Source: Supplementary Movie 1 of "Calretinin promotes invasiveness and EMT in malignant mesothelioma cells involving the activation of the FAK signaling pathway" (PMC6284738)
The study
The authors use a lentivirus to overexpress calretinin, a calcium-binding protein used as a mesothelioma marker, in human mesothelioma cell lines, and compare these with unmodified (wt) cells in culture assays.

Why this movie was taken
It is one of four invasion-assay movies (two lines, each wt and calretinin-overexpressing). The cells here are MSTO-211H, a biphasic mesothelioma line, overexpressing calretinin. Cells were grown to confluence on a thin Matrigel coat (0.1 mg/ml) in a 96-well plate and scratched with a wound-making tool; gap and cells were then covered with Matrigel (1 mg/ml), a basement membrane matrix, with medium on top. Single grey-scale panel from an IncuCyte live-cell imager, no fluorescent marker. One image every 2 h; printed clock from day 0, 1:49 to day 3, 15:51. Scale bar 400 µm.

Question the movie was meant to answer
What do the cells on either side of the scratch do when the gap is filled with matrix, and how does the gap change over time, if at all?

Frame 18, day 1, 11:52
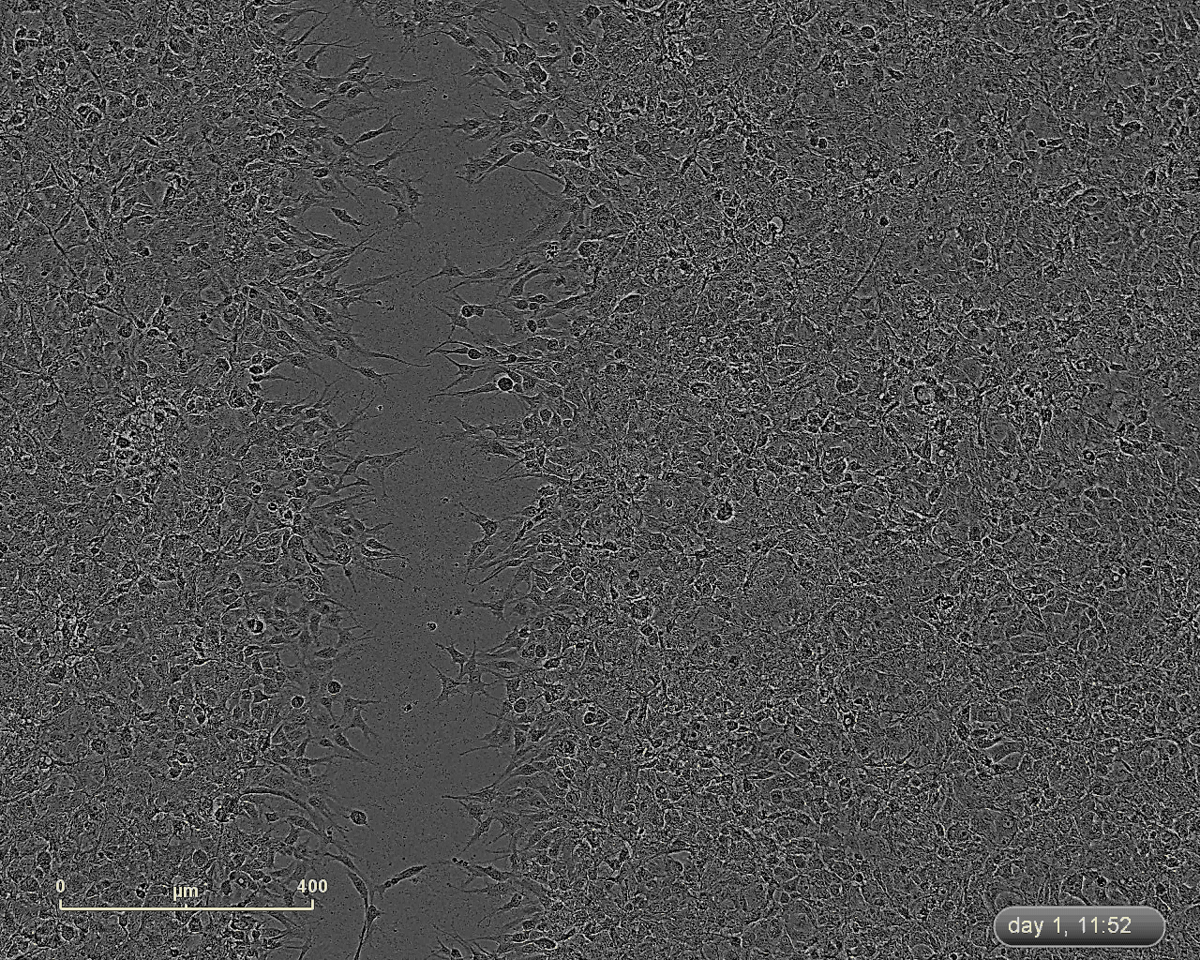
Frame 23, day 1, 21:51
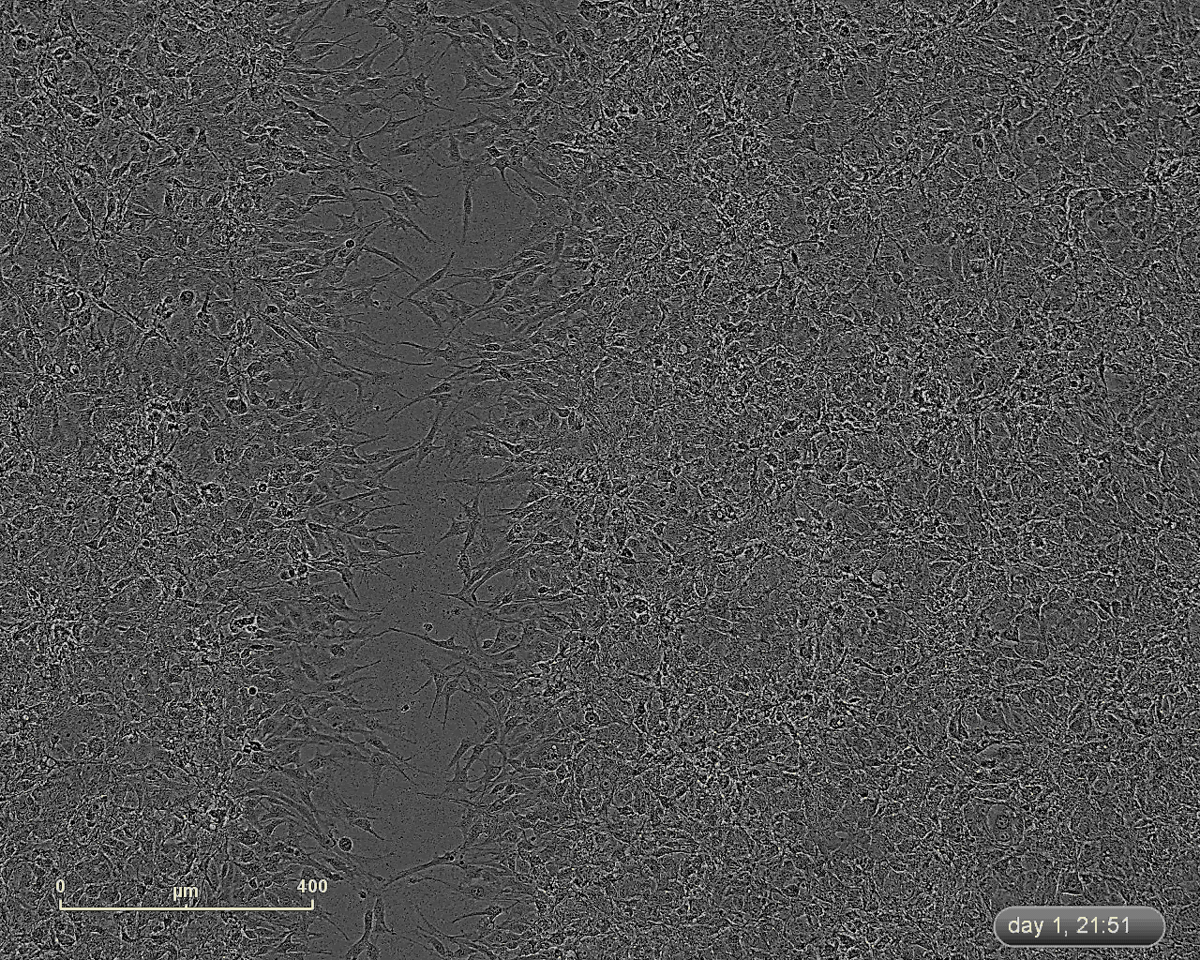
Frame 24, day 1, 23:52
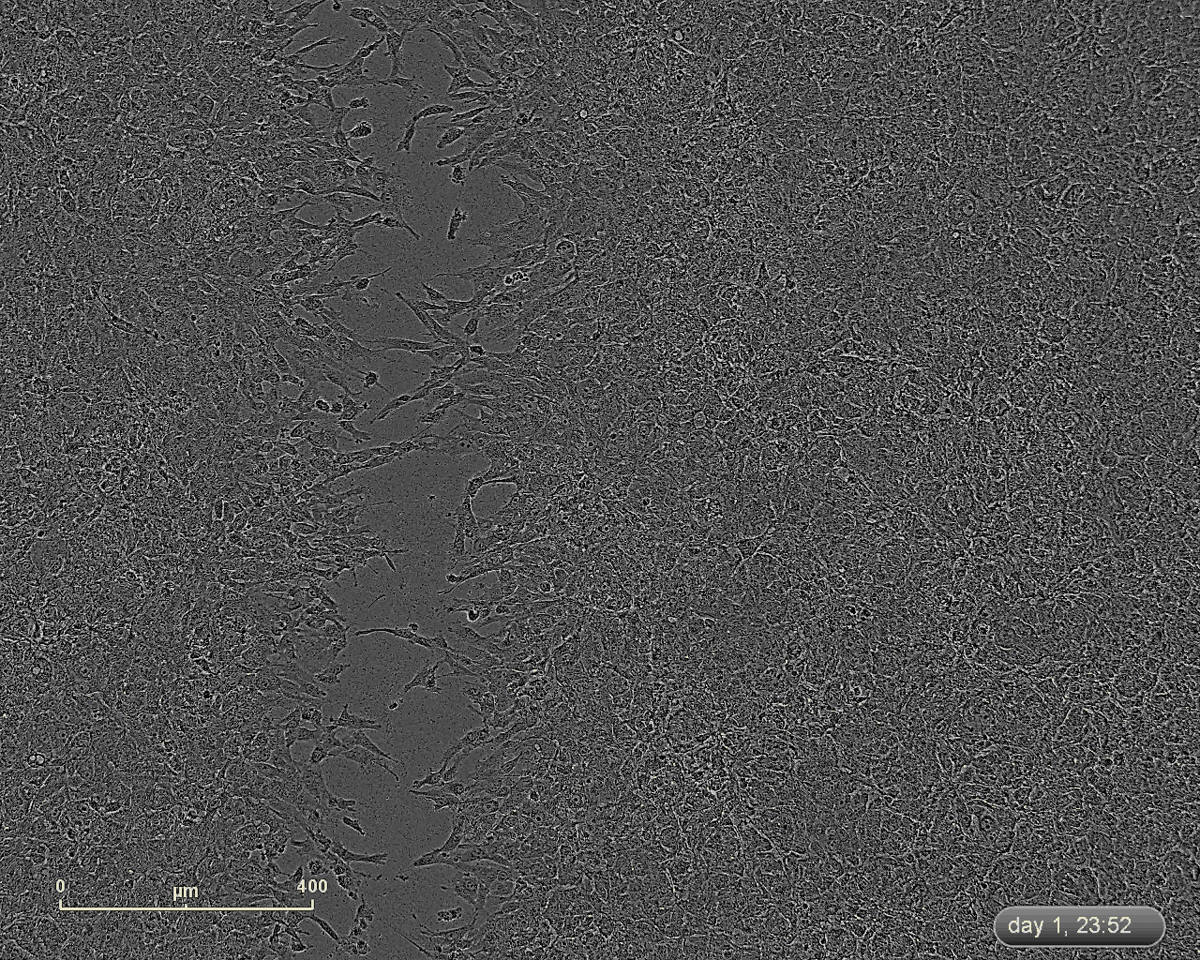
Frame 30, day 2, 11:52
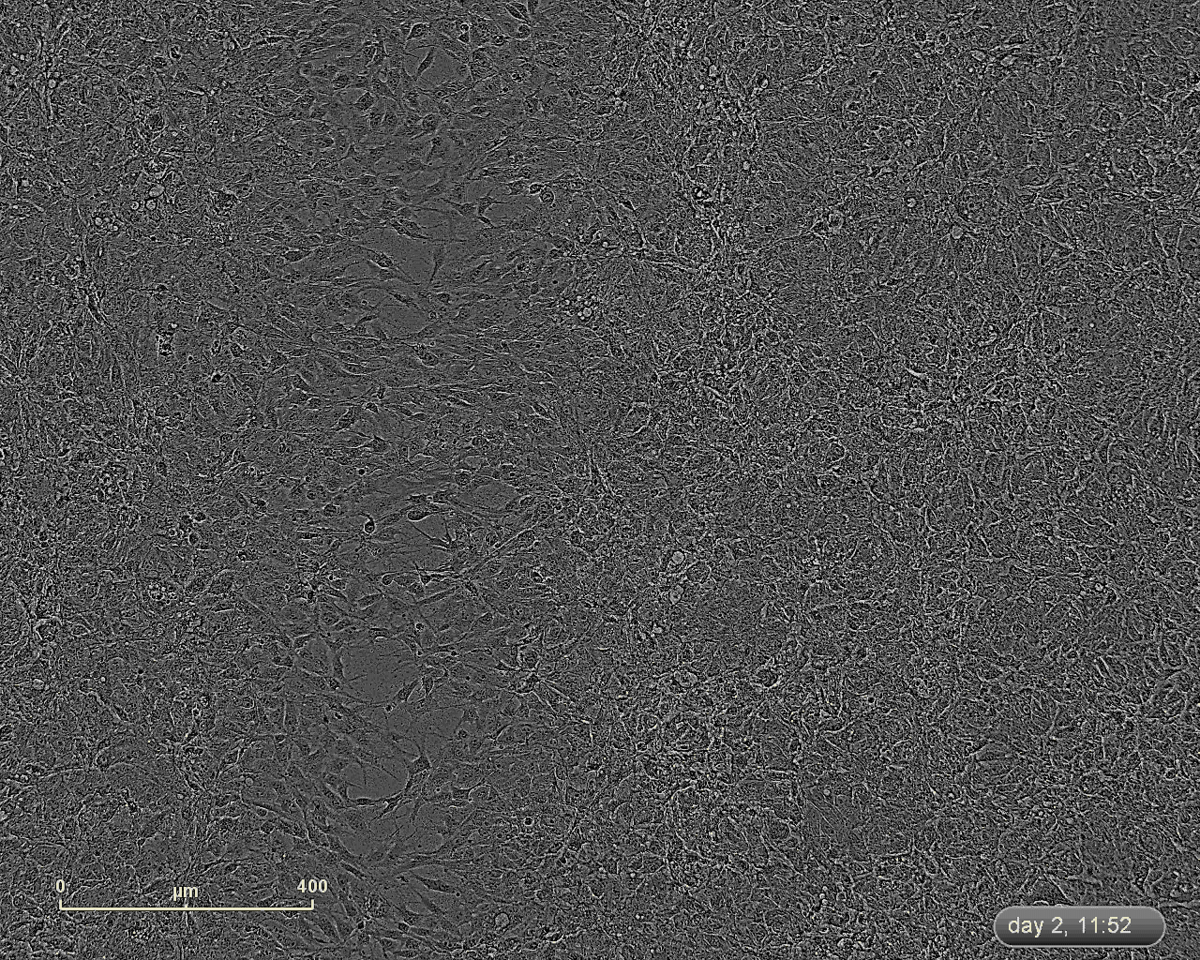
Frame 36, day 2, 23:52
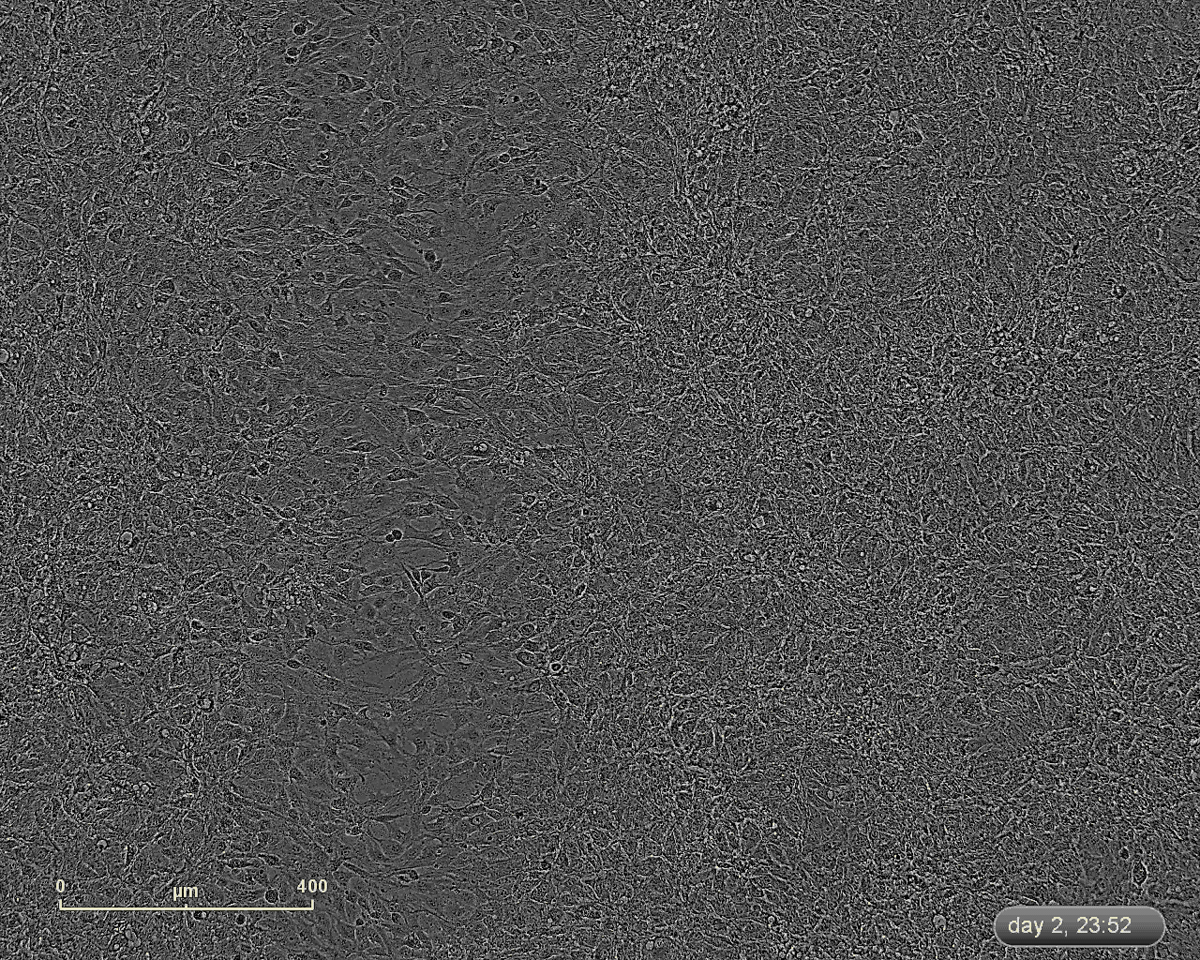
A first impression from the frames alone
Invasion restarts faster after the retraction than before it. Frames: from day 2, 3:50 cells re-extend, link the fronts at many levels and leave only scattered pockets by 11:52. The notes measured about 8 µm/h per side from 1:49 to 5:51, against about 3-5 µm/h just before the retraction, and the sheet rearranges again after having nearly stopped. Inference: the disturbance relieved a limit such as depleted medium, crowding or resisting gel, or switched cells to a more motile state. Final closure follows this event, so it could account for part of the apparent difference from the unclosed wt movie, in which the notes saw no such event. This matters for how the calretinin effect is read.

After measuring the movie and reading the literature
A mid-movie disturbance restarted stalled cancer cells
In the one filmed well of calretinin-boosted MSTO-211H mesothelioma cells, cells all over the field changed at about 47 hours, the invading cells pulled back, and the nearly frozen sheet then moved again and closed the rest of a gap that was already mostly closed; the cause was not recorded.

What cannot be tested comes first. There is one calretinin-overexpressing MSTO-211H well, no replicate, and no record of what was done to it, so the cause is inference.

The cells invade the matrix-filled gap as thin, elongated extensions and slow down as the sheet fills. By day 1, 21:51 they are almost frozen: successive frames match at 0.63, up from 0.13. Two hours later the match is 0.10, in the gap and in the far sheet alike. Invading cells are shortened or rounded and the crowded, bright sheet looks flat. The open areas still overlap at 0.53, against at most 0.26 in shuffled comparisons, so it is the same field. Such a reset occurs in 1 of 4 movies.

The cells then re-extend. Closure per side is about 7.8 um/h at frames 25-27 against 3.9 before, faster in 10 of 12 strips (p = 0.002), though not significantly with the strictest mask. The first reader's numbers stand. But measured from before the retraction, progress is 2.85 um/h, faster in only 3 of 12 strips. The burst is thus partly recovery of lost ground, and by area the retraction itself depends on the mask. What clearly changes is motion throughout the sheet, which stays raised for about 16 h.

The best explanation is an outside disturbance, probably fresh medium, that eased a culture limit. The 3 wells without a reset do not finish closing; the wt sheet turns granular and its gap cells remain as fixed remnants. Re-fed resting sheets elsewhere contract, then move. Yet Methods mention no medium change, and a jolted, cooled plate or loosened gel is not excluded.

For the calretinin claim this matters less than the first reader suggested. About 82% of the gap (71-92% by mask) had closed before the event. At about 46 h, 17% was bare here against 33% in the one wt movie. The paper's mean curve, n = 4, is near 75 um by about 42 h against about 400 in wt, and does not speed up after 48 h. The lead therefore comes first. Still, full closure here, against a wt well from an apparently different run without a reset, is not a clean comparison, and the closed example in Fig. 1D may be this well. The same group later saw MSTO-wt almost close by 50 h under weaker gel.

The paper does not report the event. The principle is ordinary; its value is as a caution about one movie.

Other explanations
(a) Plate moved, cooled or jolted, or gel loosened, with no new medium: about 25-30%. For: immediate retraction. Against: motion stays high for hours, though a loosened gel could do that. Gel displacement could not be tested: too few bare patches at frames 22-24. (b) Recovery of just-lost ground explains the closure SPEED (compatible with any disturbance): about 45%. For: 23->27 net rate faster in 3 of 12 strips only. Against: the deep sheet also moves again, 11 of 18 pre-event pockets no longer touch open area by frame 30, and final bare width is below the exponential trend, though not clearly below a straight line. (c) Focus, contrast or wrong-field artefact: under 5%; contrast does fall (43.75->40.83), but bare-area overlap is twice the shuffled maximum. (d) Spontaneous calretinin-driven switch: about 5%; synchronous, and absent from SPC111-CR (1 of 1). (e) Geometry, meeting fronts bridging: contributes to closure, cannot cause the correlation reset; speed per perimeter also rises, from 0.4-1.3 to 1.65-2.9 um/h with the middle mask, but frame 27->28 was 1.24 with the loose mask, within its earlier range.

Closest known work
Nearest: PMC9371707 (opened, passages): serum given to resting keratinocyte sheets gives an immediate burst of traction and tension, then large displacements; same order as here (contraction, then motion); differs in being deliberate, unwounded, gel-free. PMC6131553 (opened, passages): starved sheets re-fed with serum show a transient sheet-wide motility burst, maximal 8-16 h later; here motion is highest within 2-6 h and decays. LEFT AS NEW: only that an apparently similar reset, of unknown cause, sits unreported in a published Matrigel-covered invasion movie. PMC6873109 (opened, passages): same group, line and assay; MSTO-wt 'almost completely closed' the gap by 50 h under weaker gel (0.6 mg/ml), so failure of wt to close depends on conditions; no disturbance found in those passages. PMC3275555 (opened, passages): Matrigel-overlay invasion with medium replaced to add an inhibitor; no retraction-restart found in the passages. PMC4699379 (opened, passages): calretinin and scratch closure, medium replaced at the scratch. PMC2917357 (abstract in search only): cells fluidize and resolidify after stretch, a possible parallel for a jolt.

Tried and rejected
Coarse texture mask and background-scaled thresholds wrongly closed the wt gap, and were replaced by one absolute threshold with overlay; even so, the wt width at frames 27-31 falls 3.0 um/h per side as its texture roughens, so late wt rates are not trusted. First motion script gave no output, rewritten. Speck tracking of the gel worked early but had too few patches at 22-24: not evidence. Straight-line extrapolation moves from frame 25.6 to 34 with mask: not used as proof. My first draft gave 80-83% as the range closed before the event; across masks it is 71-92%. It also relied on one recognisable cell for same-field identity; replaced by the overlap test. Frame 46 of the other movies repeats 45 and was dropped. Eight searches, titles and abstracts only, found no report of such an event in a Matrigel-covered scratch assay.

